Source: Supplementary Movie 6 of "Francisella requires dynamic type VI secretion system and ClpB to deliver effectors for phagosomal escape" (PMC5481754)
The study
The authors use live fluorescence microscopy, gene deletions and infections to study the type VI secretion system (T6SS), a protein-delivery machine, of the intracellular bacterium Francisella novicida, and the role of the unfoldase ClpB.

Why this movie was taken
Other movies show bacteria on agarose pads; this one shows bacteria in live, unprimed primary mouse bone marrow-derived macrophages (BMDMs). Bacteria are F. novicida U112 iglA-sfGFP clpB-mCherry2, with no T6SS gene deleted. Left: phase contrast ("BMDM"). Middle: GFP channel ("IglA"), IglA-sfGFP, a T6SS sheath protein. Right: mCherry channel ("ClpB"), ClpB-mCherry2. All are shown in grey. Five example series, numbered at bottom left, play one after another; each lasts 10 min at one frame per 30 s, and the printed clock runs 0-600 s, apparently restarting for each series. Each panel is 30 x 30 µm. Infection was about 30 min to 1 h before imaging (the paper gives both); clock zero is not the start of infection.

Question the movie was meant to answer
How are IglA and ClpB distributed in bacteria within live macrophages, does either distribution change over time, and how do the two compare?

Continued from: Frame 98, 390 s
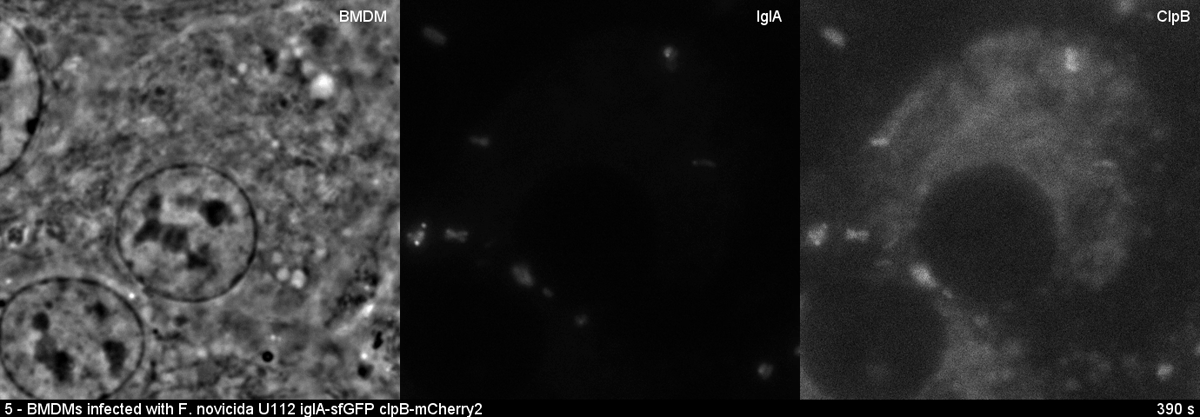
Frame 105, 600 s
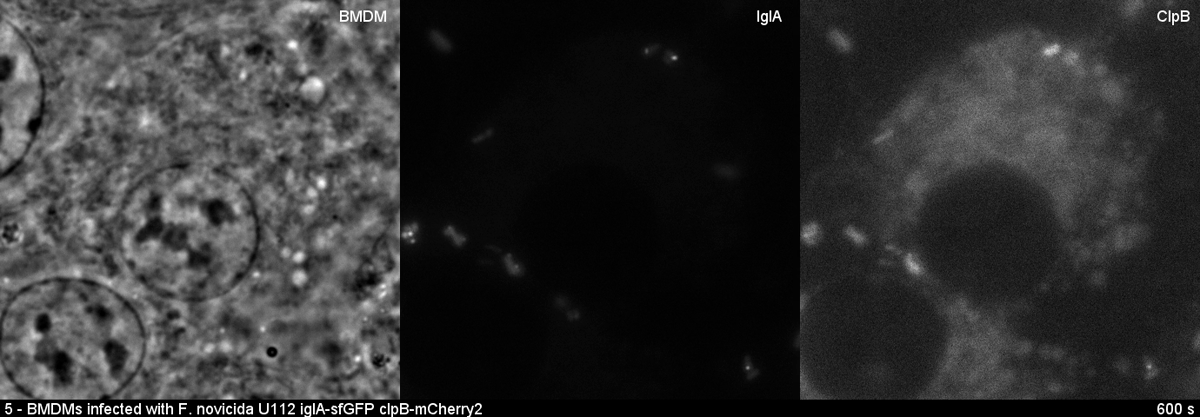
The bacteria keep sheaths at different stages to the end of this last series. The two bacteria far above the central nucleus separate again from about 420 s and stay unequal: one keeps bright IglA with weak ClpB, the other has bright ClpB along the cell and diffuse IglA until a small IglA focus appears in it by 570 s. By 600 s their brightest spots are about 2 µm apart. The two cells probably differ in protein content or depth, so strong ClpB alone does not mark a sheath being dismantled.

At lower right, a bacterium in a side-by-side pair builds a bright IglA focus by 480 s, while ClpB is not distinct at it. By 570 s the two cells have swung apart and a ClpB spot coincides with the IglA focus, again IglA first, though the rearrangement may have exposed the spot. Left-margin bacteria keep IglA foci with broader ClpB.

Across the five fields, IglA structures come and go within minutes, and ClpB stays mostly diffuse, joining some of them transiently. That supports sheath recycling by ClpB inside macrophages, but without contraction seen or a ClpB-deficient comparison, the movie cannot prove it.

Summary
*Francisella novicida* appears to build T6SS sheaths from a pool of IglA inside living macrophages, then dismantle and reuse them. In T6SSs generally, sheath contraction drives the inner tube outward and an unfoldase recycles the spent sheath, a role ascribed to ClpB in *Francisella*, which lacks ClpV [PMC6063899]. In all five fields, most bacteria hold diffuse IglA while some carry foci, and the set with foci changes within minutes. Two cells show the cycle best. In field 2, a loose rod gathers IglA into an end focus from 270 s while the rest of the cell dims, ClpB joins by 360 s, and both are spread out by 450 s. In field 3, one cell of an end-to-end pair has focal IglA at 0 s, a compact ClpB spot by 60 s and neither by 120 s. It repeats this at the same pole from 330 to 510 s. Not all ClpB spots behave this way: one at the edge of a packed group in field 2 lasts from 0 to 510 s, and IglA stays focal after it is lost. Bacteria also drift, probably carried by host cytoplasm.

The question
Partly answered. IglA is diffuse in most bacteria and focal in some, and its distribution changes over minutes in every field. ClpB is mostly spread through the cell and forms spots, some on or beside IglA foci. Where the order can be followed, IglA usually concentrates 30-90 s before ClpB: field 3 at 0, 60, 120, 330 and 390 s, field 2 at 270-450 s, and field 4 at lower left at 300-330 s. Many IglA foci lack a ClpB partner, and some ClpB spots have little focal IglA under them for minutes. The distributions and their changes are therefore clear, but the mechanism is not: 30 s sampling misses contraction, no ClpB-deficient bacteria are shown, and drift, rotation and focus changes hamper tracking. The study's movies of bacteria on agarose support the reading: ClpB joins foci after IglA gathers, and compact IglA structures persist without ClpB.

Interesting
First, a packed group in field 2 stays within a ring-bounded body while its IglA foci fade at 330-360 s and return. Bacteria may cycle T6SSs inside a shared, perhaps still intact, vacuole. I am fairly sure of the confinement and unsure of the vacuole; LAMP1 and galectin markers, imaged in three dimensions, would test it.

Second, ClpB spots seem to be of two kinds. Some appear for about one to two minutes as IglA disperses (fields 2 and 3), while others last many minutes, with weak IglA (the edge spot in field 2 before 300 s, a left-margin rod in field 4) or with IglA that does not disperse (below the nucleus in field 4). The long-lived ones may be stalled sheaths, remnants or unrelated aggregates. My confidence is moderate, as overlapping cells and focus shifts could contribute. Faster volumetric imaging with a labelled aggregate protein would help.

Third, IglA foci lie near one end of clear rods, in line with the polar assembly reported for this species [PMC5924787]. One cell in field 3 reuses the same pole, whereas the rod at the nuclear edge in field 1 loses a focus at one end, forms one at the other by 270 s and then carries both. Both poles may be competent, with the choice set by pole age or by contact with a host membrane. I am fairly sure of the positions and less sure of the cause; pole-age tracking with a labelled membrane-complex protein would test this.

